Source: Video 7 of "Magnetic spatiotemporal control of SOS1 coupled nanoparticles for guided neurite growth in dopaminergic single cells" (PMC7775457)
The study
The authors couple magnetic nanoparticles (MNPs) to a RAS-activating protein inside cultured neuron-like cells and test whether a magnet can control where they are in the cell.

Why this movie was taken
It is part of the proof-of-principle test. Human SH-SY5Y neuroblastoma cells were transfected with HT-SOS1cat-Clover (the catalytic domain of SOS1 with a HaloTag and a green fluorescent protein) and microinjected with MNPs carrying the HaloTag ligand, which binds the HaloTag covalently. This single panel shows only the rhodamine channel: red is the MNPs; Clover is not shown here. Not every injected cell expresses the fusion protein. A fine magnetic tip on a micromanipulator is brought near the cells, moved slightly towards the bottom of the image at about 4 min 40 s, and later removed; it may not be visible in this channel. Live widefield fluorescence, 60x water objective. Printed clock runs from 1 s to 6 min 41 s, with distinct frames roughly 10 s apart. Scale bar 20 µm.

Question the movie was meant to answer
Does the distribution of the MNPs inside the cells change with the presence and position of the magnetic tip, and if so where and when?

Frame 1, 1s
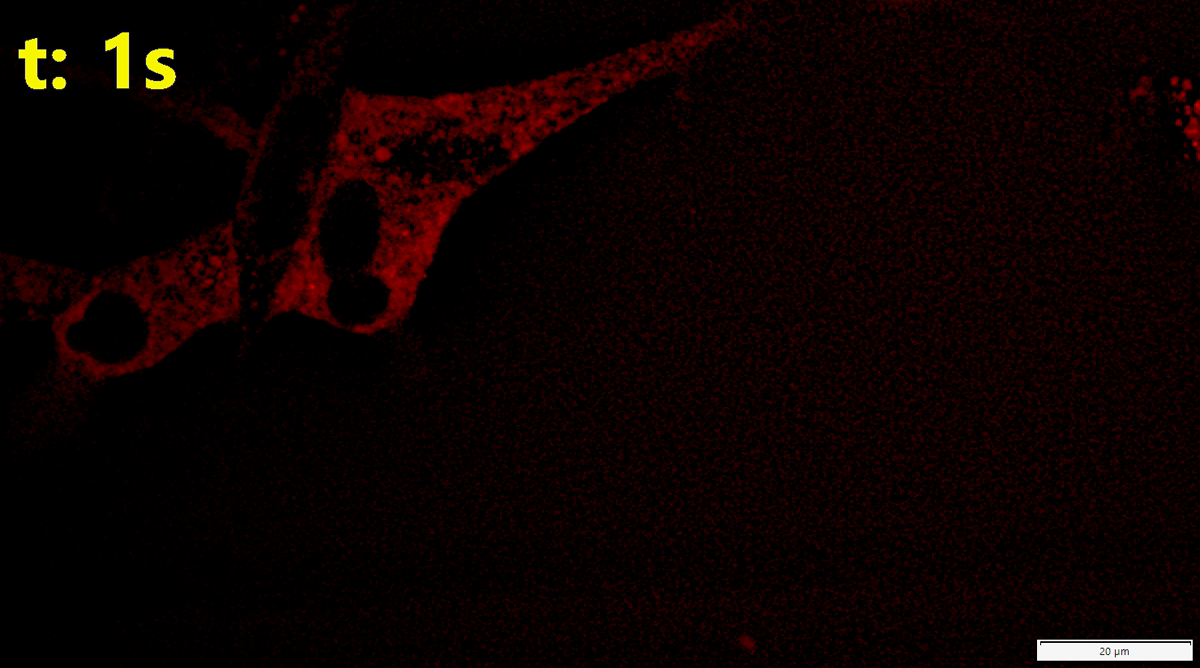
In these SH-SY5Y cells, the injected MNPs are spread through the cytoplasm, with no steep build-up on one side. They fill two bright cell bodies and a long tapering process at the larger one, so they are probably small and free enough to diffuse. That process may belong to a second, overlapping cell: the companion Clover recording of the same field shows it about five times dimmer than the body across a sharp border, though MNP signal is similar on both sides. MNPs are absent from large, smooth-edged compartments. In the smaller cell Clover fills most of that void, so it is chiefly the nucleus; the larger cell has two adjoining voids, and one could be a vacuole. The many small dark holes are probably organelles that exclude the particles, and the few bright dots may be MNP clusters or particles trapped in vesicles. A dimmer cell between the two bodies apparently holds few MNPs and has almost no Clover.

SOS1 normally loads RAS with GTP at the plasma membrane, and its catalytic domain can do this when recruited there. In the expressing cells HaloTag should bind that domain covalently to the MNPs, so a magnetic pull could concentrate RAS activation locally. This channel reports particle position, not RAS activity.

The test is whether a tip's field gradient can outcompete diffusion and cytoplasmic crowding. The larger cell's outer flank is somewhat brighter than the cytoplasm just inside it, but not brighter than the opposite corner, and thickness could explain this. This frame is the reference for later change.

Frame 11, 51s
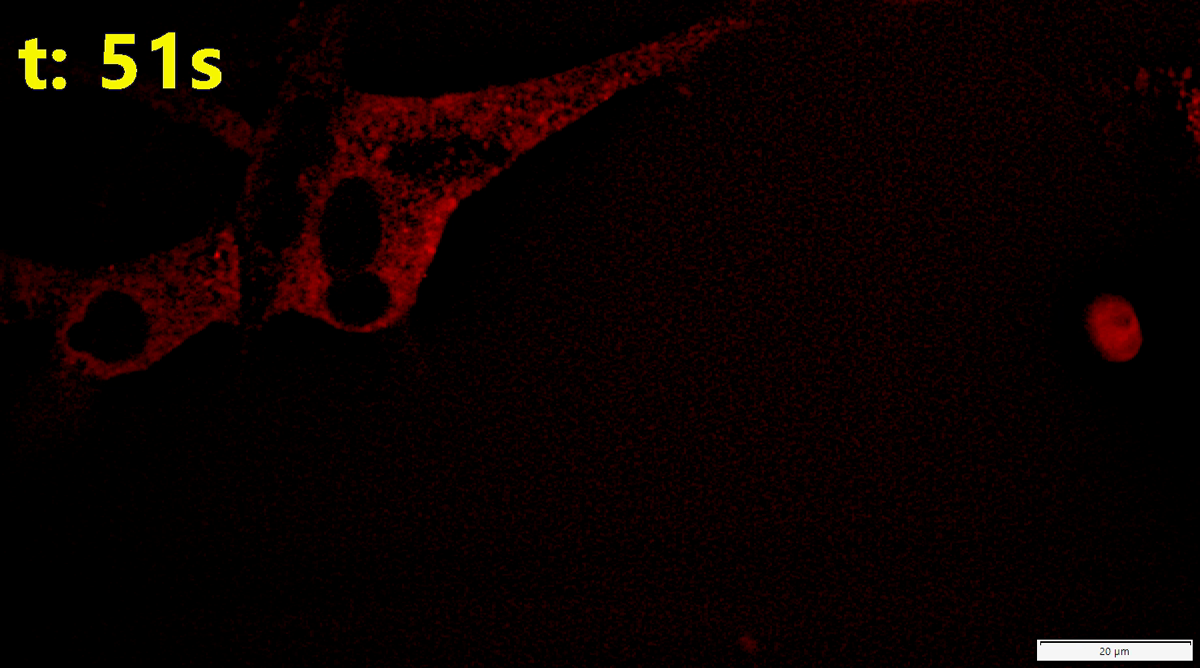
The MNPs are beginning to shift within both bright cells, toward the side where a compact, bright oval body has newly appeared. By 41 to 51 s, MNP signal is stronger in a strip along the larger cell's outer flank and weaker in its opposite lower corner. The smaller cell is likewise brighter at the border facing its neighbour than around its nucleus. The cell outlines and large voids barely move, so this is probably particles drifting through cytoplasm rather than cells migrating. Thickness alone therefore explains the flank less well than I suggested at 1 s.

The oval body, absent at 41 s and roughly 85 µm from the larger cell, is probably the end of the magnetic tip, though drifting debris or a loose cell is possible. The asymmetry is already hinted at 41 s, which would fit a tip approaching before it became visible. The same direction in two separate cells favours an external pull, but the shift is modest; a small focus change could contribute. Most MNPs remain dispersed, as expected if diffusion and crowding oppose the force.

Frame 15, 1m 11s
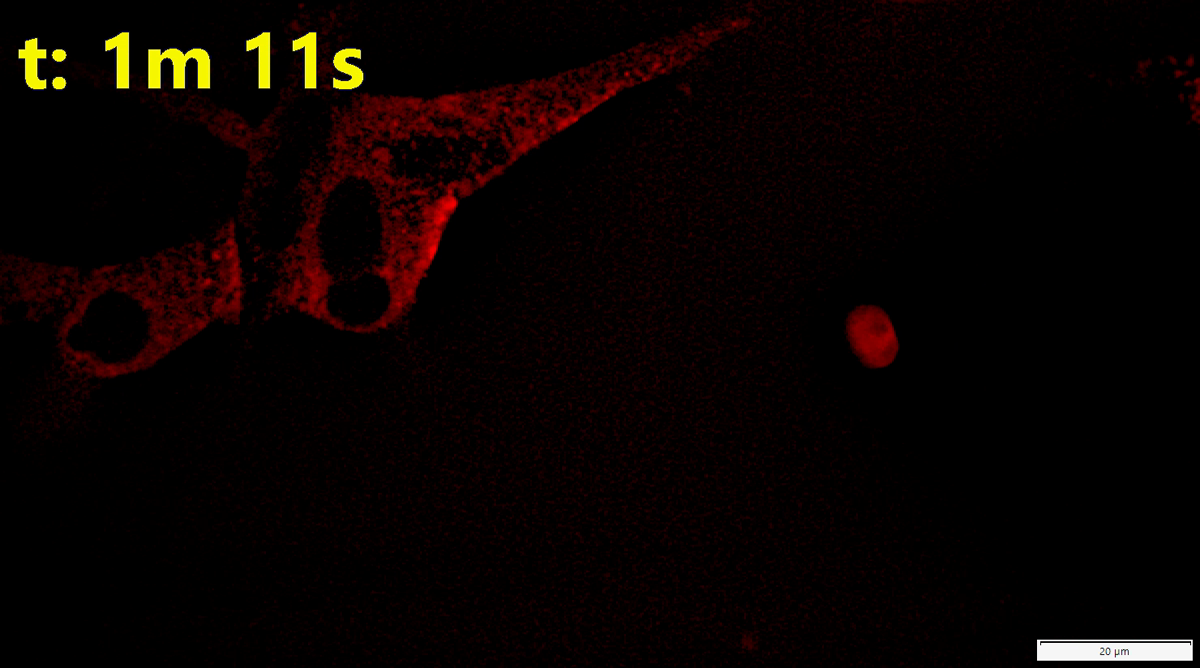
The MNPs are now packing against the larger cell's tip-facing edge: the broad flank strip has sharpened into a narrow, bright rim, strongest at the corner below the process, with a thinner line along the process's lower border. Cytoplasm just inside this edge has dimmed, although the tip's growing shadow may contribute. The rim was already strengthening at 1 min 1 s, while the oval body was nearly still; by 1 min 11 s that body had advanced about 30 µm, to within about 60 µm of the cell. This stepwise approach and the dark halo around it make debris unlikely, so it is very probably the tip.

A steeper field gradient probably drives particles faster than diffusion respreads them, until the cortex and plasma membrane stop them. The unchanged outline and voids argue against cell movement. The smaller, more distant cell responds too: its neighbour-facing border climbs from about 1.4 to 1.9 times its own cytoplasm, less than the larger cell's rim, consistent with a weaker pull. Another cell's tapering end beside the smaller cell's nucleus also begins to brighten, probably as its own MNPs collect at its tip-facing end. Many MNPs remain dispersed.

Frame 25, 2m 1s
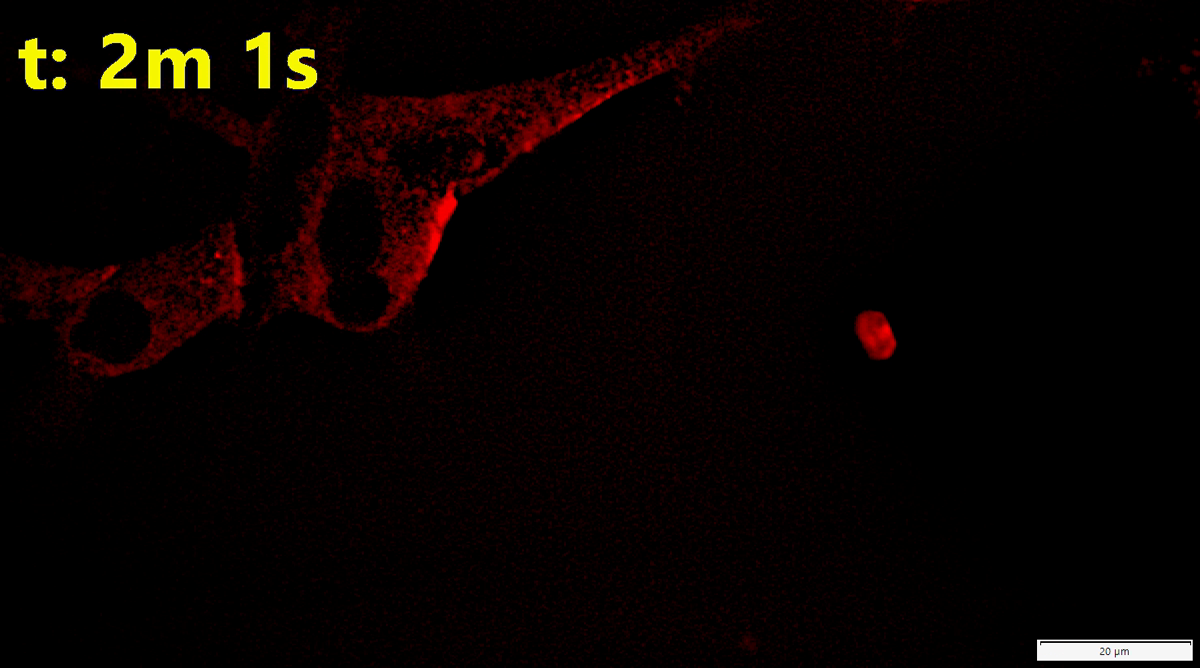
The MNPs keep accumulating at the larger cell's tip-facing edge while the tip holds nearly the same lateral distance, about 60 µm away. The rim brightens and thickens inward through 1 min 31 s to 1 min 51 s, strongest below the base of the process, then changes little by 2 min 1 s. The cytoplasm around and behind the large voids dims, as expected if particles are being drawn from it. The gain slows probably because back-diffusion and crowding are approaching balance with the pull, or because the freely mobile MNPs are running out; those still dispersed may be held by organelles or cytoskeleton.

The smaller cell behaves the same way: its neighbour-facing line reaches about twice the brightness of its cytoplasm by 1 min 21 s, then levels off. Beside its nucleus, the tapering end of another cell lights up as a streak. It was already rising before the tip's outline sharpened at 1 min 41 s, so the refocus then is not its main cause, and MNPs are probably piling up at that cell's tip-facing end. The refocus could still exaggerate later contrast. A faint strand also starts to show in a side branch near the end of the long process. No cell visibly moves toward the tip.

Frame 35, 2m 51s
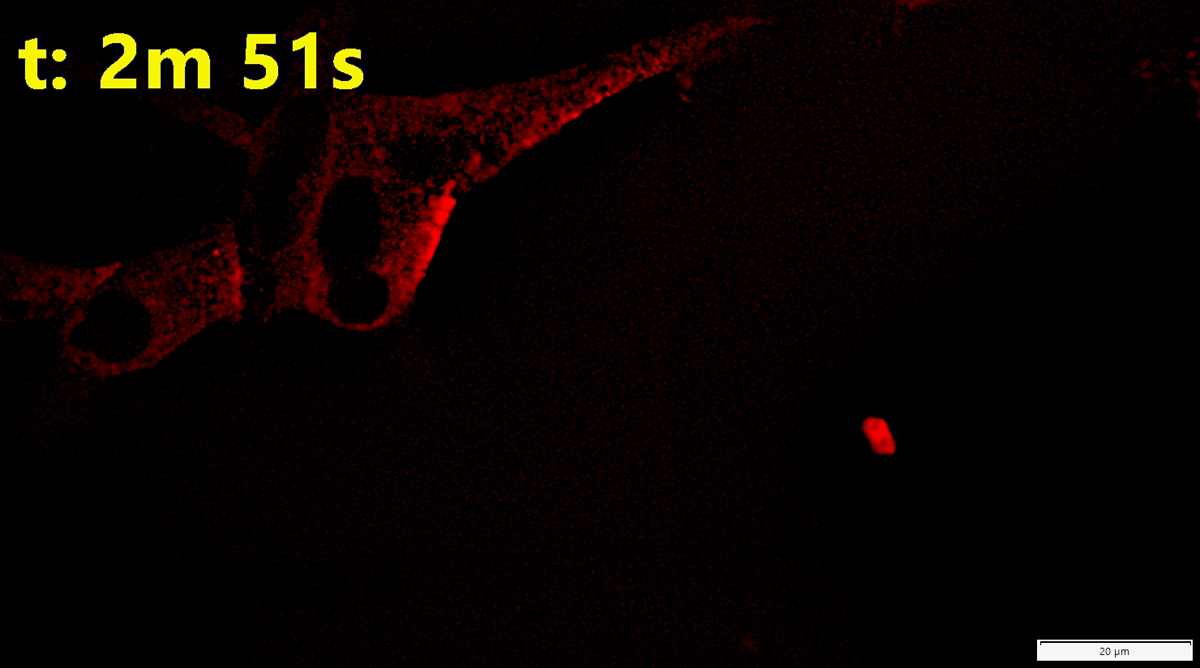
The MNPs stay packed against the larger cell's tip-facing edge, and the bright zone becomes a broader band reaching somewhat farther down the flank, away from the process. The tip steps about 13 µm sideways between 2 min 21 s and 2 min 31 s, in the direction of that lower flank, then nearly holds position. From the cell, this turns the pull by only about 10° and leaves the distance near 60 µm, so a small redistribution is all I would expect. Particles already at the membrane could slide along it, while newly arriving ones stack behind them.

The evidence for sliding is weak: the lower flank gains roughly 15% while the corner below the process gains nothing, but the tip sharpens and the voids regain crisp edges, so refocusing could produce part of the broader band. The smaller cell's neighbour-facing line also holds, at a little over twice its cytoplasm, and the streak in the cell beside it persists. None of the cells moves, and many MNPs remain dispersed. Retention of the asymmetry in several cells for another 50 s fits a sustained magnetic pull, though trapping at the cortex could also help hold particles there.

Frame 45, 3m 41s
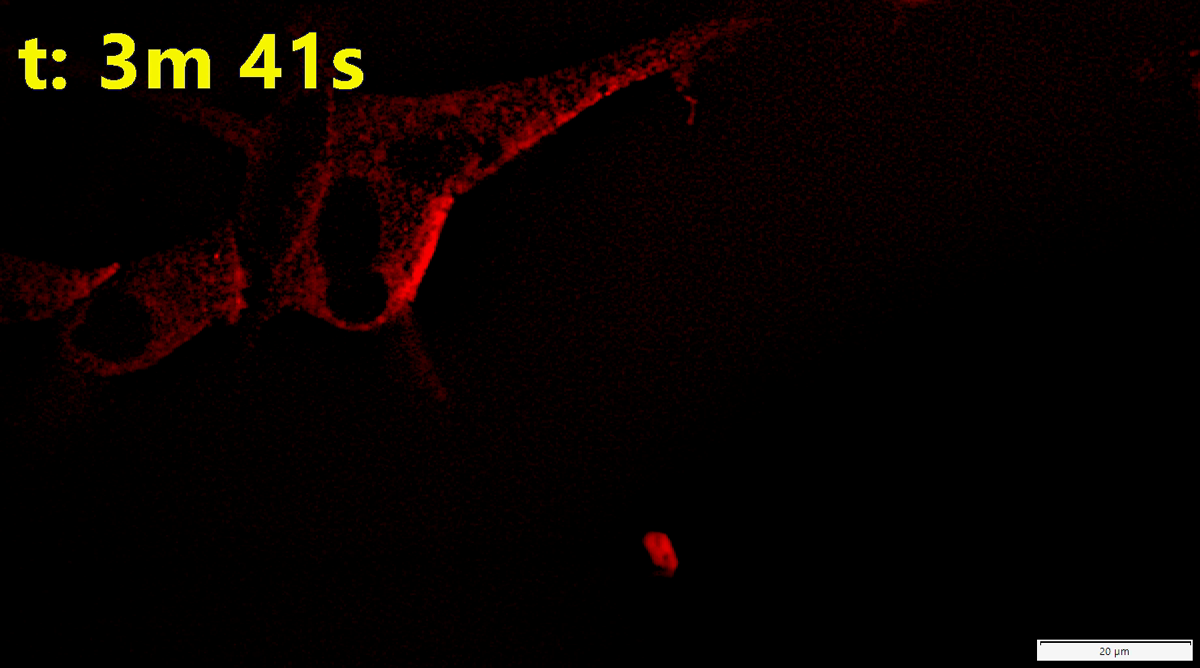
The MNPs redistribute along the larger cell's tip-facing membrane as the tip makes its largest reorientation so far. Between 3 min 1 s and 3 min 11 s it moves about 30 µm, ending near 50 µm from the flank and turning the pull by roughly 30° toward the cell's lower end. The rim then tightens into a more continuous line reaching the lower corner, beside the smaller void: signal there rises by more than half within 40 s while the corner below the process fades. Particles probably slide along the cortex while others arrive from the interior, so the pool is not wholly trapped there. This supports the sliding I called weakly evidenced.

From that corner, a thin process about 12 µm long gradually becomes visible, pointing roughly toward the tip. It was barely detectable here before, but the companion Clover recording shows it faintly from the start, so MNPs are entering an existing process rather than a neurite growing. The side branch of the long process fills in the same way, its MNP strand reaching farther along a curved course at 3 min 41 s than at 3 min 11 s. The streak beside the smaller cell's nucleus brightens too, so the pull still acts on distant cells. The cell bodies stay in place.

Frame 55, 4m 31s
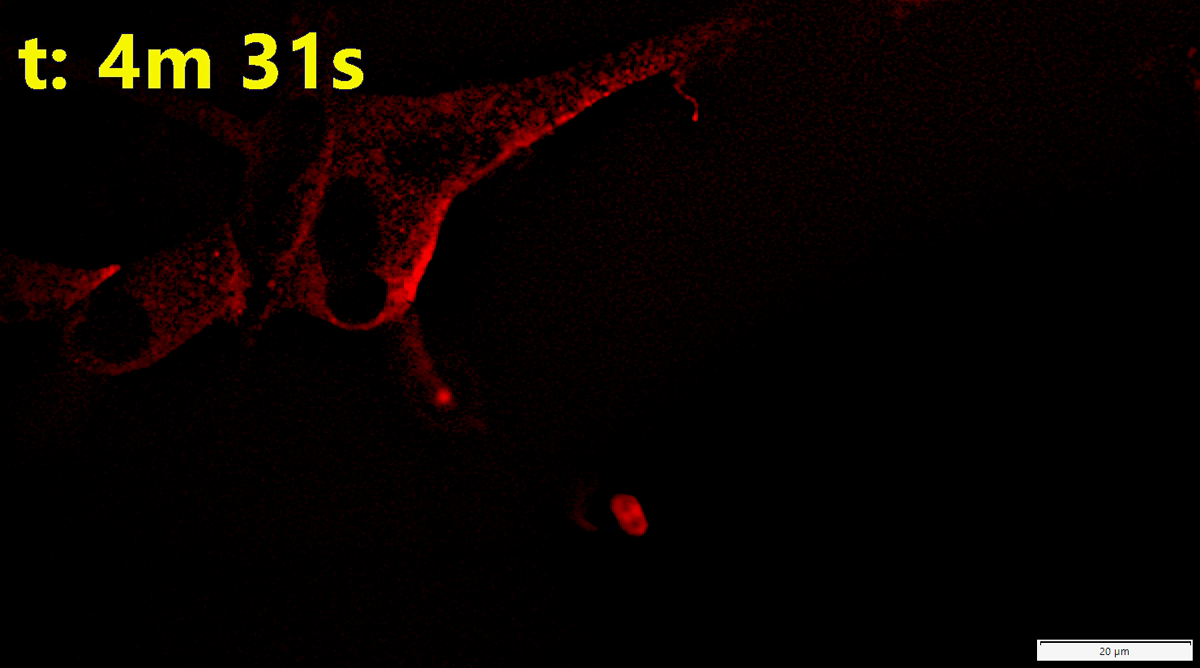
The MNPs are moving into the thin process at the larger cell's lower corner and collecting at its far end. A spot becomes clear there at 3 min 51 s, when the tip jumps to about 13 µm from that end, and brightens about fourfold from 3 min 41 s to 4 min 31 s. It stays in place while the process fills behind it, again as expected for an existing process. In other work a magnetic tip likewise drew MNPs into neurites of induced neurons [PMC6787644]. The narrow end probably acts as a trap, as the flank membrane does. In the companion Clover recording the same spot also brightens, so SOS1cat-Clover probably comes along with the particles.

The spot keeps growing after the tip withdraws to about 25-30 µm, so the pull remains sufficient, perhaps helped by particle clustering. A faint ring around it suggests it lies slightly out of focus, so focus may affect its brightness. A fainter strand beyond it, toward the tip, could be a finer extension.

Along the flank, the upper corner dims by about a fifth while the lower corner stays bright, consistent with MNPs moving toward the process. The side branch fills to a brighter, thicker end. The smaller cell changes little, but the streak in the cell beside it is now about five times its starting brightness, and a thin line follows the dim middle cell's tip-facing border. Even cells with few particles therefore show the same pile-up.

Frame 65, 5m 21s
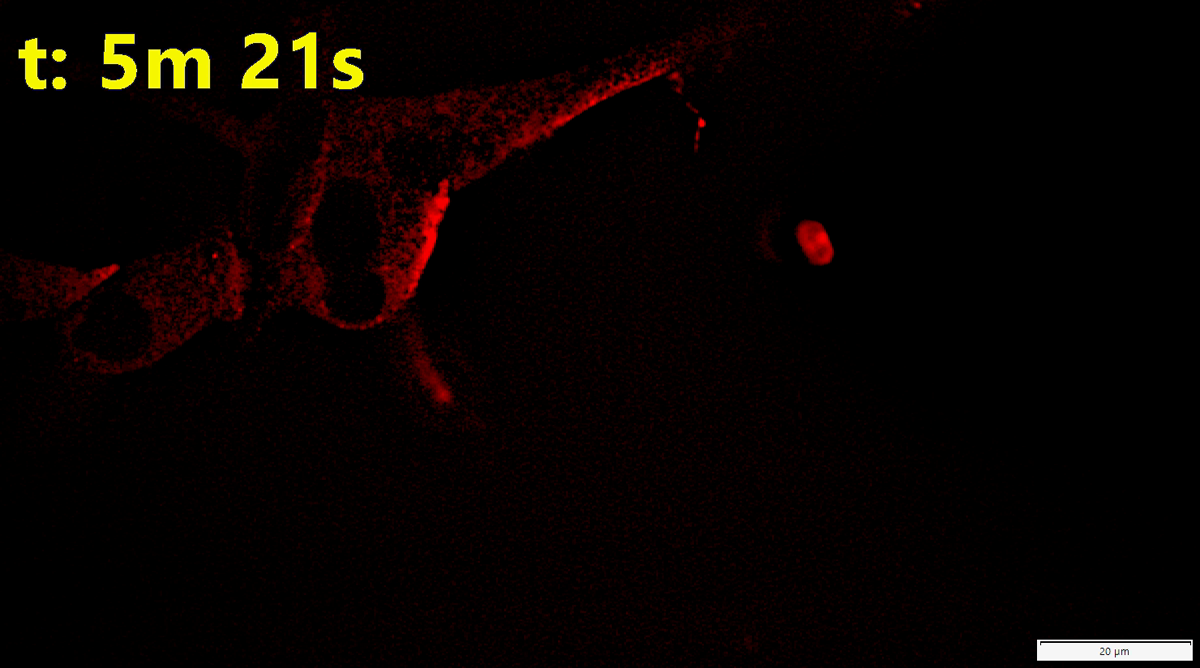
The MNPs reverse their redistribution within the larger cell as the tip swings back past its flank toward the long process. The tip moves about 37 µm between 4 min 41 s and 5 min 1 s, toward the process rather than in the described direction. By 5 min 21 s the lower corner and the crescent under the smaller void dim, while the upper flank brightens and gains knobby clumps at its corner. Particles probably slide back along the cortex, so little of this pool is permanently anchored.

The spot in the lower process spreads into a streak, as expected if the weakened, redirected pull lets MNPs diffuse back. The closed end therefore held them only while the pull pointed there, although a focus shift also blurs this region. Meanwhile the process's side branch, now nearest the tip, shows beads and MNP signal about 4 µm beyond its former end, suggesting particles entering a fine extension; stretching of the branch is possible. The last step, 15 µm away, leaves the new pattern largely intact. The smaller cell changes little.

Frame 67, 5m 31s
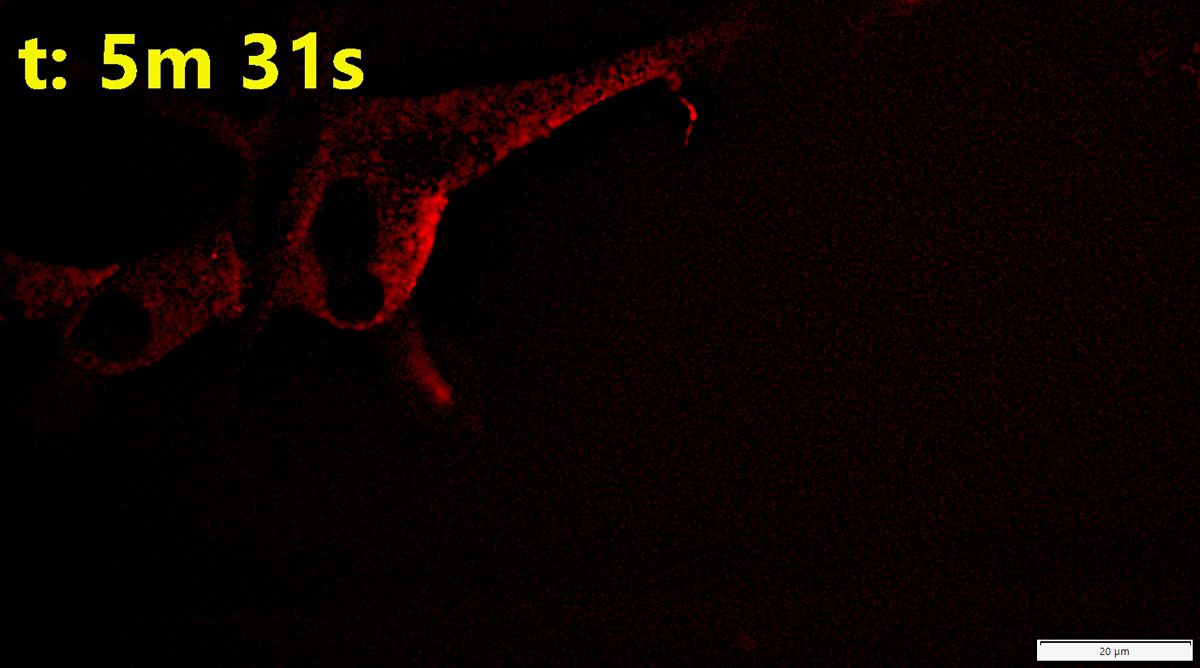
The MNPs begin to relax back into the cytoplasm as the pull is lost. The tip and its shadow are gone by 5 min 31 s, so it has been withdrawn. In the larger cell, the hard flank rim softens and blends into a wider inward gradient, its contrast with the cytoplasm just inside falling from about fivefold to threefold, and the knobby clumps at its upper corner flatten. Diffusion down the MNPs' own concentration gradient probably drives this. Loss of the shadow and a slight refocus, which crisps the smaller void, could exaggerate the cytoplasmic brightening.

The quick change is local. The whole flank region stays nearly twice as bright as the opposite corner, as expected because particles need only a few micrometres to blur a rim but must cross the crowded cell to even it out. The streak in the lower process barely changes, probably because a narrow tube empties slowly. The smaller cell's neighbour-facing line becomes more diffuse, and the streak in the cell beside it also fades.

The beaded side branch shifts nearly 2 µm back toward the long process and curves, its bead and far end moving together. This supports the stretching I allowed at 5 min 21 s: particles inside probably tugged a flexible branch, which then recoiled, though fluid drag from the departing tip is possible.

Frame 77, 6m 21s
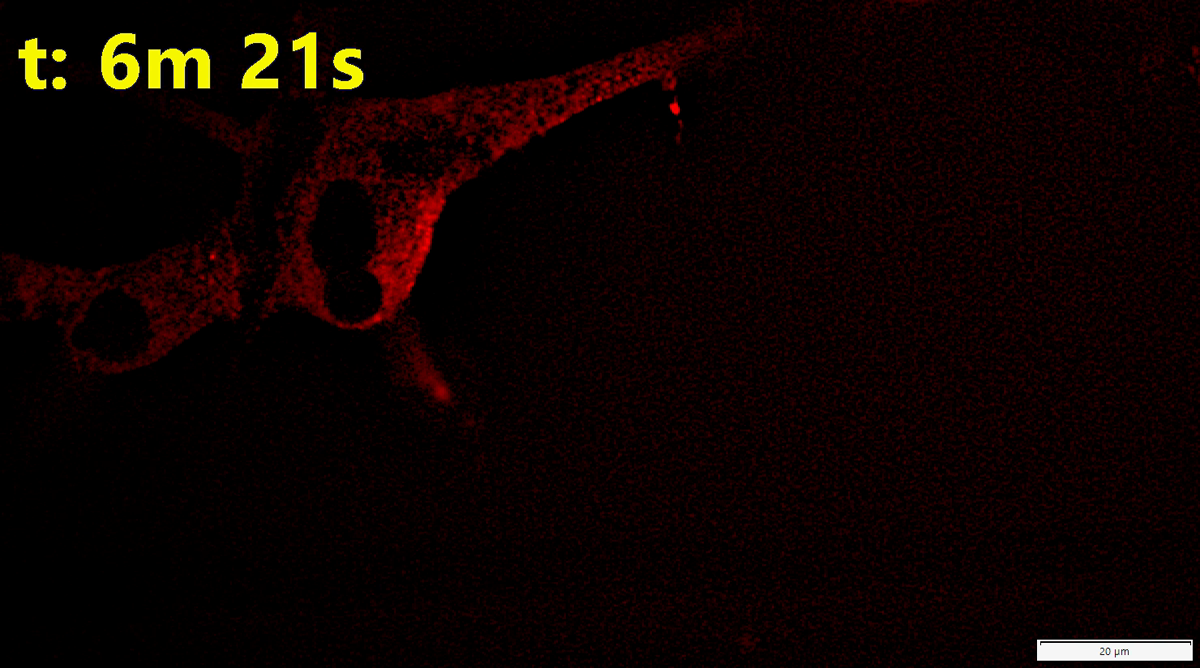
The MNPs keep spreading back through the cytoplasm with the magnet gone, which makes the earlier build-up largely reversible. In the larger cell, the compact flank rim broadens within about 20 s into a gradient reaching the voids, then changes more slowly; the long process's bright lower border also evens out. Diffusion should slow like this as the gradient flattens, with crowding or weak cortical trapping probably holding the remainder. The flank is still the brightest region at 6 min 21 s, so recovery is incomplete. The smaller cell loses its neighbour-facing line and looks nearly uniform, as expected from its weaker bias. The streak in the cell beside it also disappears almost completely, so that build-up needed the magnet as well.

The lower process dims but keeps a small spot at its end, perhaps clustered particles, though it remains out of focus.

The side branch creeps a further 2 µm or so back, while the long process itself shifts the same way by up to about 0.5 µm. The thickened strand beside its bead gathers into a rounder bead, and a thin strand still extends beyond it, so the branch swings back and straightens without fully withdrawing. This gradual movement favours elastic relaxation of a stretched branch over drag from the departing tip; membrane rounding after tension loss, or MNP clumping, could form the bead.

